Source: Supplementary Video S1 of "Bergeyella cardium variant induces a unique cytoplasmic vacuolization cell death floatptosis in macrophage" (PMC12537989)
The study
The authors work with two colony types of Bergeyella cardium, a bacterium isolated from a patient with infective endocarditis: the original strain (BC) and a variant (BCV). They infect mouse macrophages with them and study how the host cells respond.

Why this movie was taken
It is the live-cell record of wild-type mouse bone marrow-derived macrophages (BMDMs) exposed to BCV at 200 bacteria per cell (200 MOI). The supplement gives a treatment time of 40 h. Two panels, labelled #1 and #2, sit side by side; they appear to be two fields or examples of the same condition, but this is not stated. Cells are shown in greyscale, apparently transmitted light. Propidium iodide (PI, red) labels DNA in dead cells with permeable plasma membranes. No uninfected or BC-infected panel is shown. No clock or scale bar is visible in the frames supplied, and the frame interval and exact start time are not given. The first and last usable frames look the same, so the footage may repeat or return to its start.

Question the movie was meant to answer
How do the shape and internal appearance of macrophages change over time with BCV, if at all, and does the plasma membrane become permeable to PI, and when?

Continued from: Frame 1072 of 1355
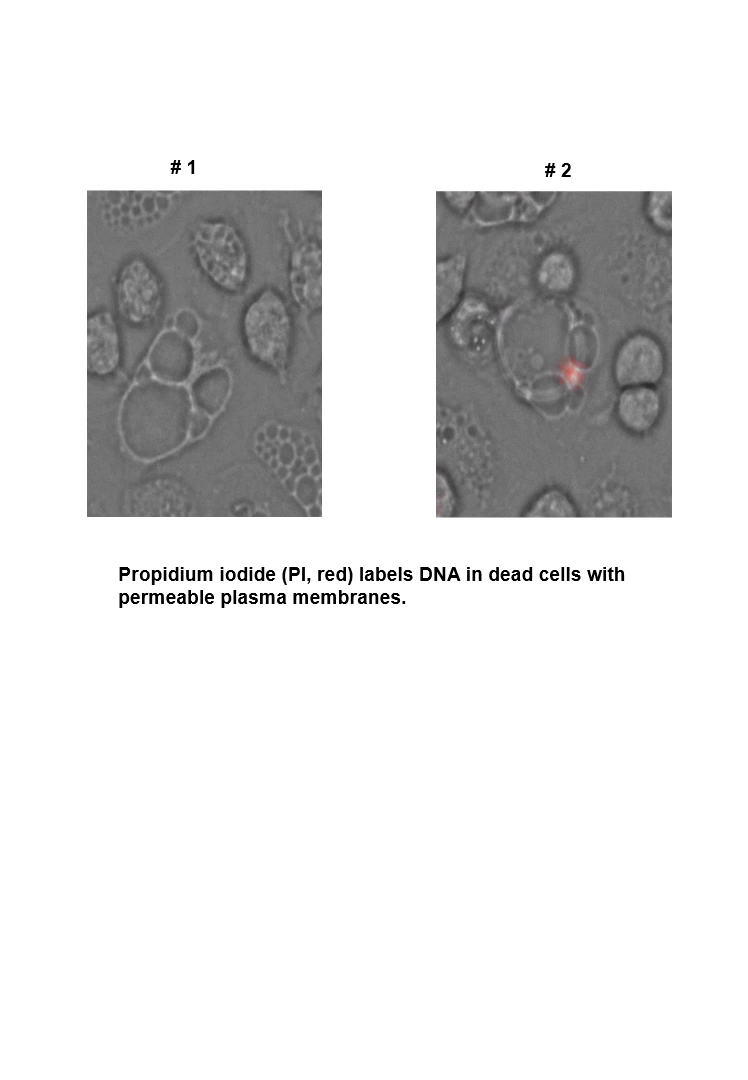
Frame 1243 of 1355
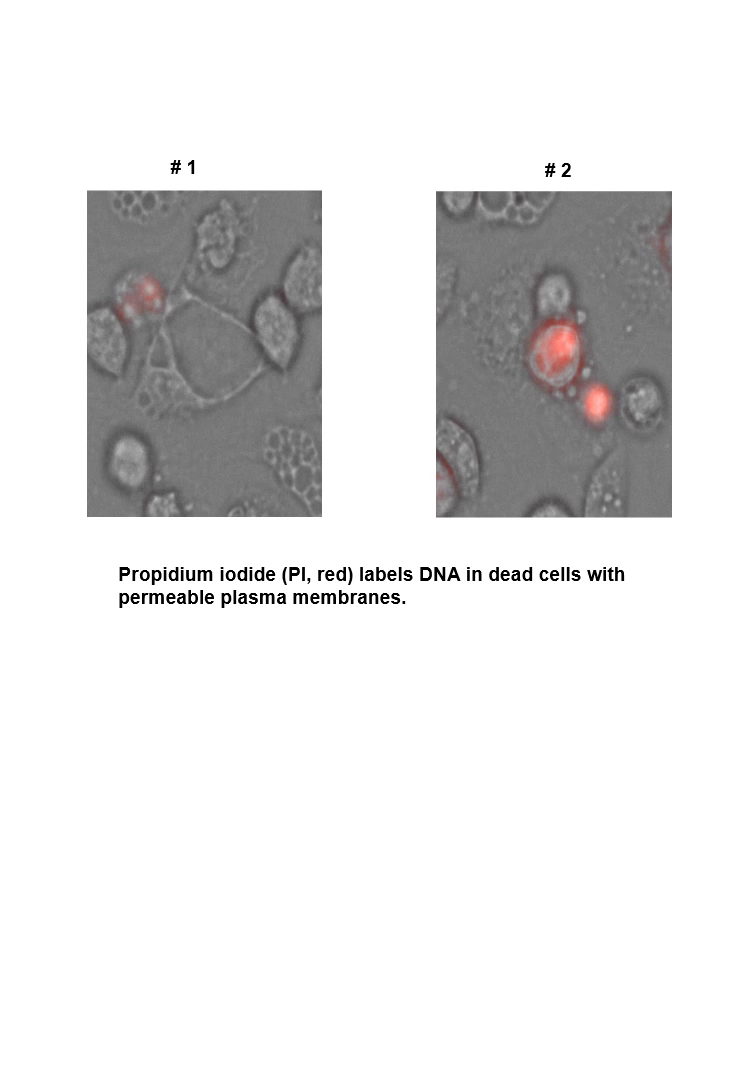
The breached cell in #2 collapses in two stages, ending the pause in its deflation. Its giant compartment and side vacuoles shrink quickly between about frames 1093 and 1117, leaving a compact, round corpse that still holds small vacuoles; their membranes have probably begun to fail, letting fluid escape through the already leaky plasma membrane. Near frame 1213 it changes abruptly again: a pale sac bulges from its lower side, small vesicles scatter around it, and by 1219 the body is smaller and smooth-rimmed. The vesicles are probably shed membrane. PI spreads from the wedge into a broad, bright mass, probably because the nucleus is no longer squeezed by vacuoles and overlaps stained cytoplasm, although display variation adds to the brightness.

Death also spreads among its neighbours. The left-hand macrophage swells, turns pale, takes up PI near 1141–1159, shifts and is gone by 1165, probably detached; its granular pocket may have been an early sign of failure. One of the two right-hand cells becomes rough and blebs near 1159–1171, pales to a ghost, and is a compact, strongly PI-bright body by 1180. That order, seen in place, shows blebbing before nuclear staining. Its granular companion stays PI-negative. The upper cell touches the corpse without visible engulfment. #1 replays.

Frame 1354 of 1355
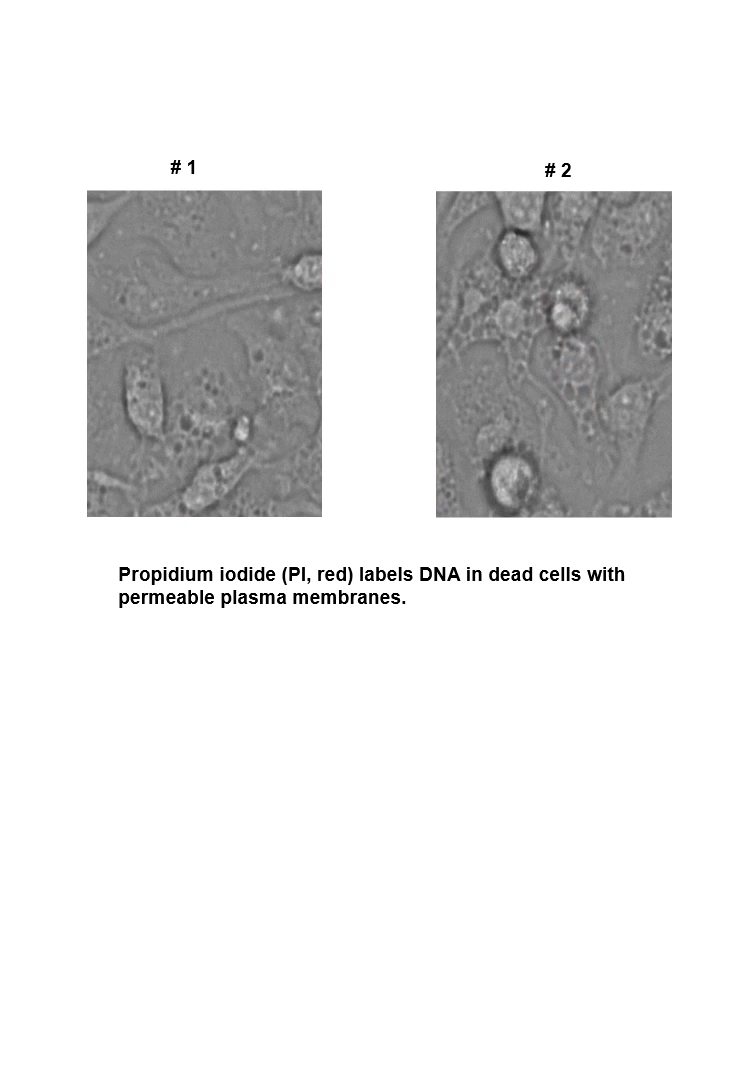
The breached cell in #2 now breaks down into a nuclear remnant. It first keeps a rounded rim and patchy PI, so some vacuole structure probably outlasted the collapse I described. The rim then gives way abruptly, leaving a smooth, uniformly PI-bright nucleus in pale, granular material, as expected if the membranes fail and soluble cytoplasm escapes. The lower-left cell ends similarly, with a small, bright nucleus in ragged remains, while loose vesicles scatter nearby. These remnants then persist. The upper cell and the granular right-hand cell still exclude PI, and neither engulfs the corpse.

Both panels then return to their spread, PI-free opening, a restart rather than recovery. Across the movie, vacuoles coarsen, then some cells breach and end as nuclear remnants, but #1's giant-vacuole cell excludes PI to the end, so vacuolation and rupture are separable. Without a control or clock, neither BCV causation nor timing in hours is established, and PI cannot name the death pathway.

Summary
Macrophages internalise fluid and particles into endosomes, macropinosomes and phagosomes, whose size depends on fusion, membrane removal and fluid balance. Here that balance probably shifts toward fusion and fluid gain. Times are frame numbers, because no clock is shown.

In #1 (played first, #2 held), spread, already vacuolated cells exclude PI at frame 1. By frame 130 the central cell carries large vacuoles, reduced to four by about 172 and almost to one by 535, mainly by fusion. A motile neighbour shows faint, unstable PI from about 244, blebs near 493 and collapses, then leaves a persistently PI-positive remnant by 610. Other cells take up PI from 565. The giant-vacuole cell excludes PI throughout, and its vacuole loses roughly a quarter of its area before the replay at 679.

In #2 (from about 685, #1 replaying), a honeycomb of vacuoles coarsens by 808. PI enters the giant-vacuole cell from about 880 and persists; the corpse deflates between about 994 and 1057, collapses by 1117, sheds vesicles near 1213, and leaves a nuclear remnant by 1282, before the restart at 1354. Nearby cells stay motile, though some die.

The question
The movie answers this partly. Macrophage shape and interior clearly change: spread cells contract or round, and vacuoles become fewer and larger (frames 1, 130, 265 and 556 in #1; 685, 808 and 979 in #2). Some plasma membranes become PI-permeable after vacuolation, in #2 from about 880 and in #1 from 565 to 610. Other cells, including the giant-vacuole cell in #1, remain PI-negative. Brightness fluctuates in step in the two panels, so they were probably recorded together; the #2 breach then falls at the stage #1 shows near 205, well before #1's first deaths. If one pass of about 675 frames spans the stated 40 h, these are very roughly 12 h and 33 h, but that scale is an assumption. Faint PI is ambiguous, because the overlay shows it only where it outshines the grey image. Without uninfected or BC-infected cells, the movie cannot attribute these changes to BCV, and PI cannot identify the death pathway.

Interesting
1. Vacuole size does not predict rupture: #1's giant-vacuole cell excludes PI, and even shrinks its vacuole, while cells with smaller vacuoles die; #2's giant-vacuole cell breaches early. Vacuolation and lysis may be separate responses. In glioblastoma cells, two related compounds cause indistinguishable vacuolation but only one kills (PMC6335761). I am confident of the observation, not the cause. Track many cells with BCV, BC and no bacteria, adding PIKfyve, macropinocytosis or death-pathway inhibitors.

2. In #2, the giant vacuole stays inflated after PI entry (880 to about 994), loses about a third of its area by 1057–1072, then collapses. Its membrane may outlast the plasma membrane. I am fairly confident of the order, less of the mechanism. Image LAMP1 or Rab markers, a preloaded lumenal dextran and PI together.

3. Living neighbours touch the #2 corpse, but none visibly engulfs it (979–1345). Efferocytosis may be impaired, or the corpse may simply be too large or lack suitable signals. My confidence in a defect is low, since two dimensions can hide uptake. Feed labelled apoptotic cells to infected and control macrophages, and stain corpses for phosphatidylserine.

